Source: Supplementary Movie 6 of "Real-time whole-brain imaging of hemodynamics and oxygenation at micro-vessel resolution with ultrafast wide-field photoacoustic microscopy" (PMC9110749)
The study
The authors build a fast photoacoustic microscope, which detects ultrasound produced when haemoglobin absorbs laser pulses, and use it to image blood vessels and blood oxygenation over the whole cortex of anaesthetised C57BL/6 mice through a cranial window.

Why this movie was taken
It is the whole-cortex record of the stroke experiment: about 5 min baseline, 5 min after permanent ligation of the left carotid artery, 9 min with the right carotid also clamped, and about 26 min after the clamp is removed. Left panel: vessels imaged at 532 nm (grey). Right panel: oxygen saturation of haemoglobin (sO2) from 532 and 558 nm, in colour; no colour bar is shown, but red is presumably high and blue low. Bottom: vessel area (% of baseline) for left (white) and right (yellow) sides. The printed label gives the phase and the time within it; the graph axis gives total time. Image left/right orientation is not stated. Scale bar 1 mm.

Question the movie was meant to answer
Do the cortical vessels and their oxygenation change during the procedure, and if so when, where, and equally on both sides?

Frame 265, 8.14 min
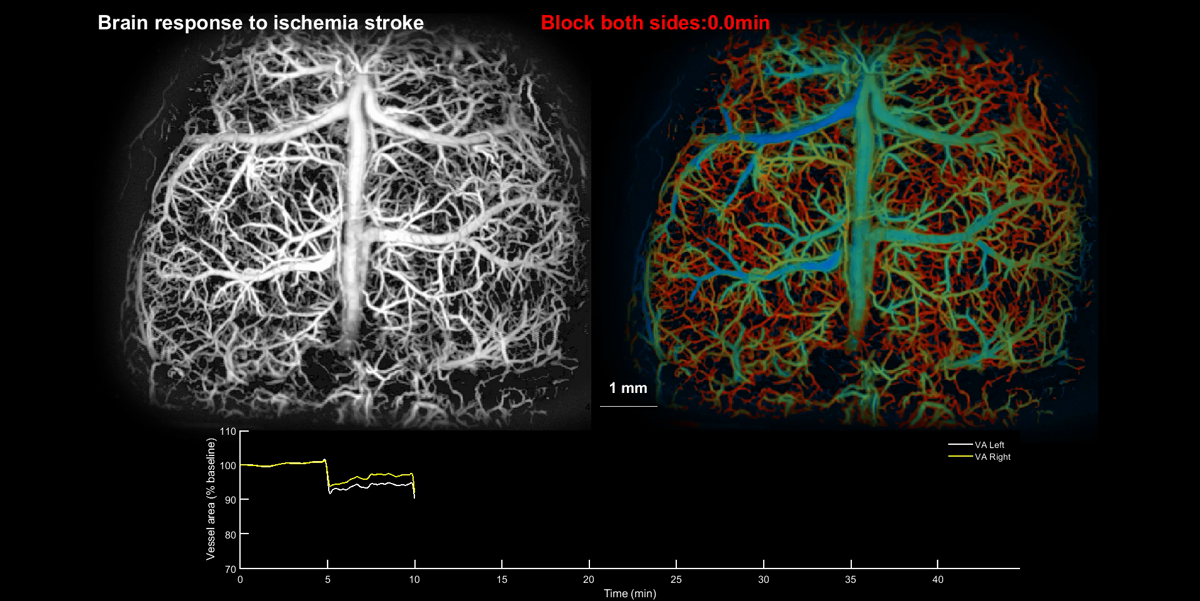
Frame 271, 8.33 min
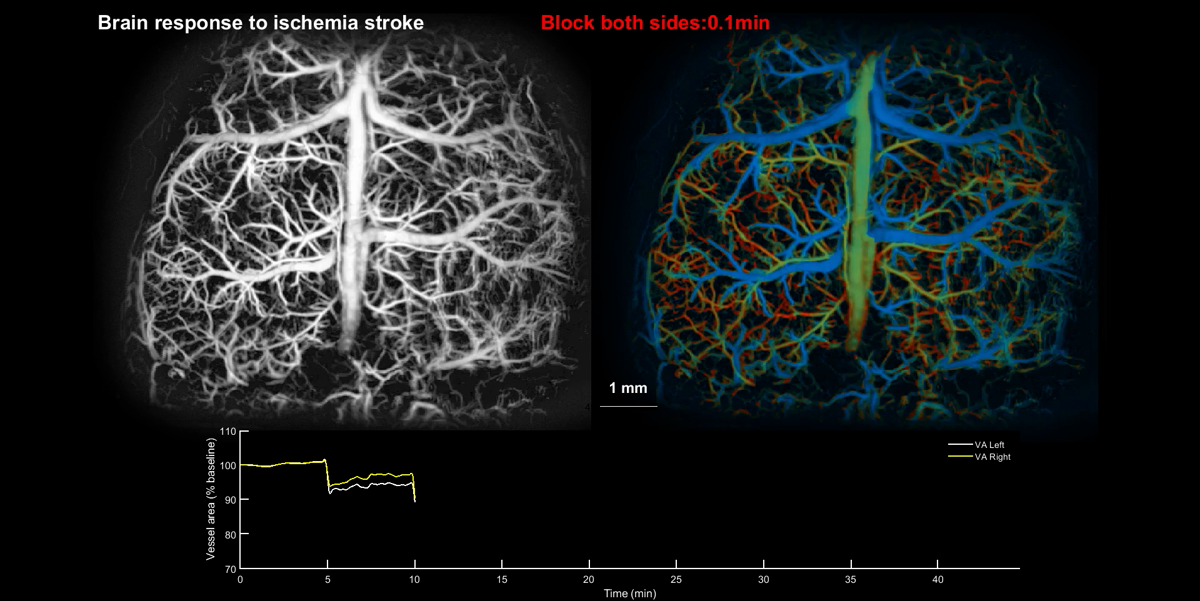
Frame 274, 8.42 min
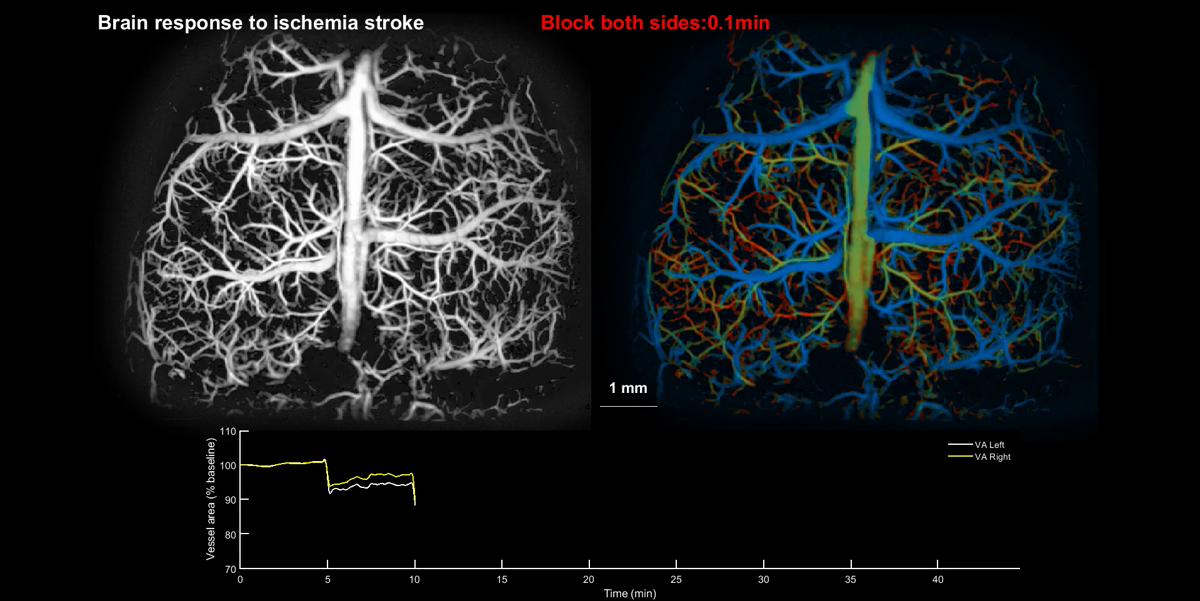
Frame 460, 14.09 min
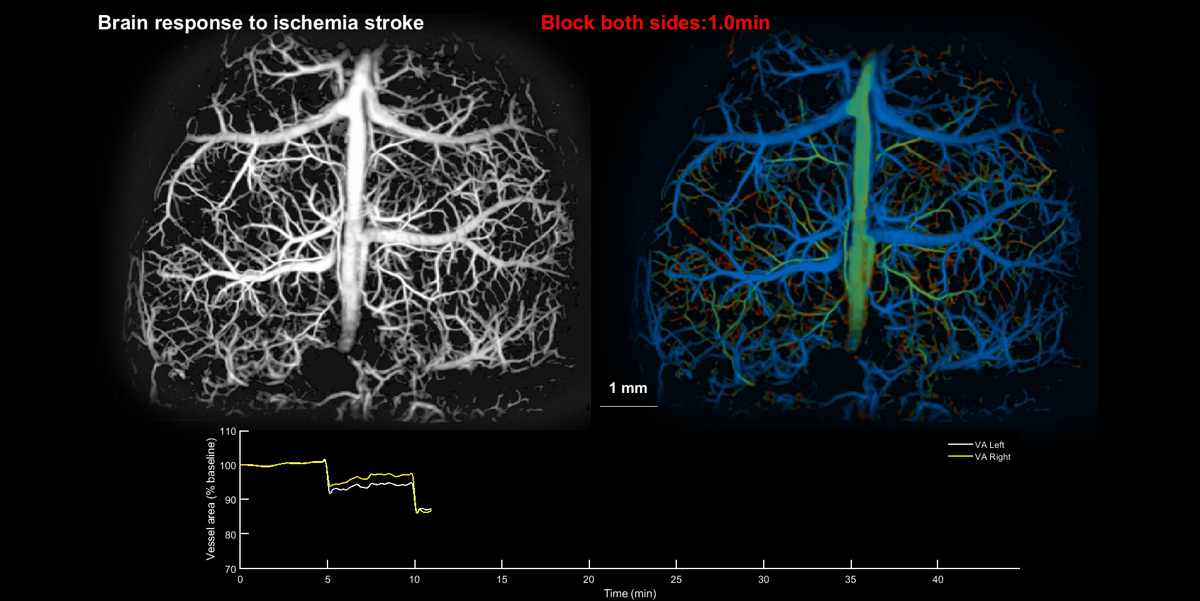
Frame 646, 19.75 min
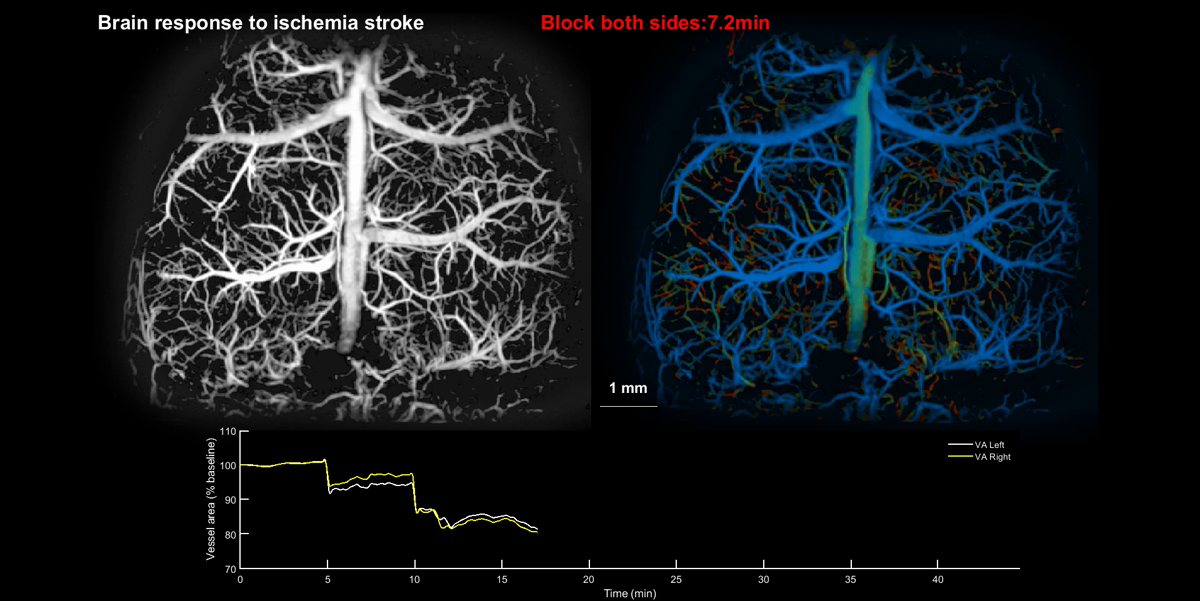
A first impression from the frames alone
A second vessel-loss wave sweeps the cortex about one minute after both carotids are closed. Seen: after a plateau at 86-87%, slender vessels thin and desaturate laterally, and the loss crosses about 2.5 mm in roughly 0.2 min (about 10 mm/min); the other hemisphere follows in several patches. Known: bilateral carotid occlusion readily triggers ischaemic depolarization in rats. Inference: the front could be arteriolar constriction following depolarization, but its apparent speed exceeds ordinary SD. Near-simultaneous depolarization at many sites or retreat of perfusion from terminal territories could mimic a wave.

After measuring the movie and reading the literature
Small arteries close in sequence during severe ischaemia
In the one mouse recording available, about one minute after both carotid arteries were shut many small arteries on the brain surface faded from view, in order from near the outer edge toward the midline on one side and nearly together about 7 seconds later on the other, and partly returned within a minute while both arteries stayed shut.

This rests on one event in one animal (1 of 1). No depolarization, flow or pressure record exists, so its cause is untested. Supplementary Fig. S9, which shows this experiment, could not be displayed.

Seen: when the second carotid was closed, vessel area fell at once and then held steady for nearly a minute. Between about 55 and 75 s many slender vessels then faded on both sides. Of 52,050 thin-vessel pixels, 7,468 lost more than half their signal; the same test inside the plateau gave 32 and 0, while 2,287 pixels gained. In image-left, apparently the ligated side, half-loss ran from 58 s near the lateral margin to 70 s near the midline (53 tiles, R2 0.62), an apparent 17 mm/min. The outermost strip was later, so the order is not perfect. Image-right followed about 7 s later by median, patchily, with no planar front (p 0.61). Losses reached 21% of thin-vessel pixels, against at most 2.6% in hypoxia and 4.4% under SNP.

The loss was concentrated in arteriole-like vessels: 41-43% of red or yellow thin pixels, 7% of blue, with steady venous signal. From about 1.8 min these vessels partly returned on both sides together, dipped, then settled near half, with both carotids shut. The close-up movie, apparently the same recording, shows fading and return. The first reader's observation holds, with a higher hemispheric speed; desaturation is only partly supported because the colour panel flickers.

Inferred: ischaemic depolarization with arteriolar narrowing fits best. In rats, double carotid occlusion causes an early depolarization with a second flow drop (PMC9259535), though later, at 155 s. The paper's labelled waves also make small vessels vanish, at 2.56 mm/min. The faster hemispheric sweep suggests staggered or multiple onsets. Against a uniformly fast front, several well-correlated segments ran locally at only 3.9-5.9 mm/min, and 4 of 16 left segments ran backwards; several ordinary-speed foci are possible. The main rival is a fall in arterial pressure or collateral supply, favoured by synchronous reopening. SNP hypotension did not reproduce the closure, but SNP dilates arteries, so that control is weak. My pipeline also failed to recover a labelled later SD, so I cannot compare speeds by one method.

The paper plots summed vessel area (S9m caption; movie curve), but the passages read discuss only depolarizations after release. What is left as new is the single-arteriole timing map and its asymmetry. Pressure plus direct-current or potassium recording, in more animals, would decide the cause.

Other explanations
1. Passive collapse from a pressure fall or failing collateral supply: about 30%. For: synchronous reopening; no pressure record; PMC9259535 shows uniform passive flow drops that follow pressure under anoxia; the source paper attributes microvessel constriction under SNP to low pressure. Against: SNP, reported to take pressure from 80 to 30 mmHg, removed at most 4.4% of thin-vessel pixels, but SNP dilates arteries and carotids were open, so this control is weak. An ordered left side would need a pre-existing perfusion gradient, which was not measured.
2. Ordinary-speed SD from one site: about 5%; hemispheric speed and the patchy right side oppose it. SD from several sites is kept within the leading explanation because some segments ran at 3.9-5.9 mm/min.
3. Retreat from watershed territories: about 5%. The lateral-first order argues against it but does not exclude it, since perfusion territories were not mapped.
4. Absorption change rather than vessel volume: <5%. The grey 532 nm panel loses vessels; deep hypoxia turns vessels blue with at most 2.6% loss. Display thresholding may turn narrowing into disappearance.
5. Playback, drift or focus artefact: <3% for the loss (null plateau windows, steady veins). The playback change at about frame 530 lies close to the reopening, so its exact time course is less secure.

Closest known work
Nearest, opened: PMC9259535. Rats, bilateral carotid occlusion gives ischaemic SD after 155 +/- 33 s with a further transient CBF drop, regarded as propagating active spreading ischaemia, against a uniform passive drop with anoxic SD. Same: a second perfusion loss soon after double occlusion. Differs: rat, laser speckle flow in a restricted window, electrically verified, longer latency. Left as new: the timing map of single arterioles over both hemispheres, the left-right asymmetry, and partial return during occlusion, in one mouse.
PMC9110749 (source, opened): labelled post-release SDs at 2.56 mm/min, left side only.
PMC3137632 (opened): terminal depolarization at 2.3 mm/min in human slices; no arteriole map in the passages read.
Abstracts only: PMC6572820, PMC5736969. Leads not read: Shin 2006 (cited by opened papers); Murphy 2008 (from memory, not found). The search covered only openly licensed papers.

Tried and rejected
Failed positive control: my pixel pipeline did not recover the first post-release SD in the main movie; losses were scattered on both sides (1,952 left, 1,124 right pixels), with about 10 s per kept frame. SD speed therefore rests on the authors' text and my reading of their overlay (about 3 mm/min).
Within-vessel directions were mixed (12 of 16 left segments lateral to medial, most weakly correlated) and cannot prove direction against flow.
The right-side planar front came out negative. Desaturation was not shown for lateral-left vessels.
First hemisphere split used a wrong midline, discarded. Local-area half-time maps were replaced by per-pixel timing with tile bootstrap. Linear-interpolation test of slow frames was inconclusive.
Could not be run: independent animal, pressure, depolarization, flow; viewing Fig. S9.

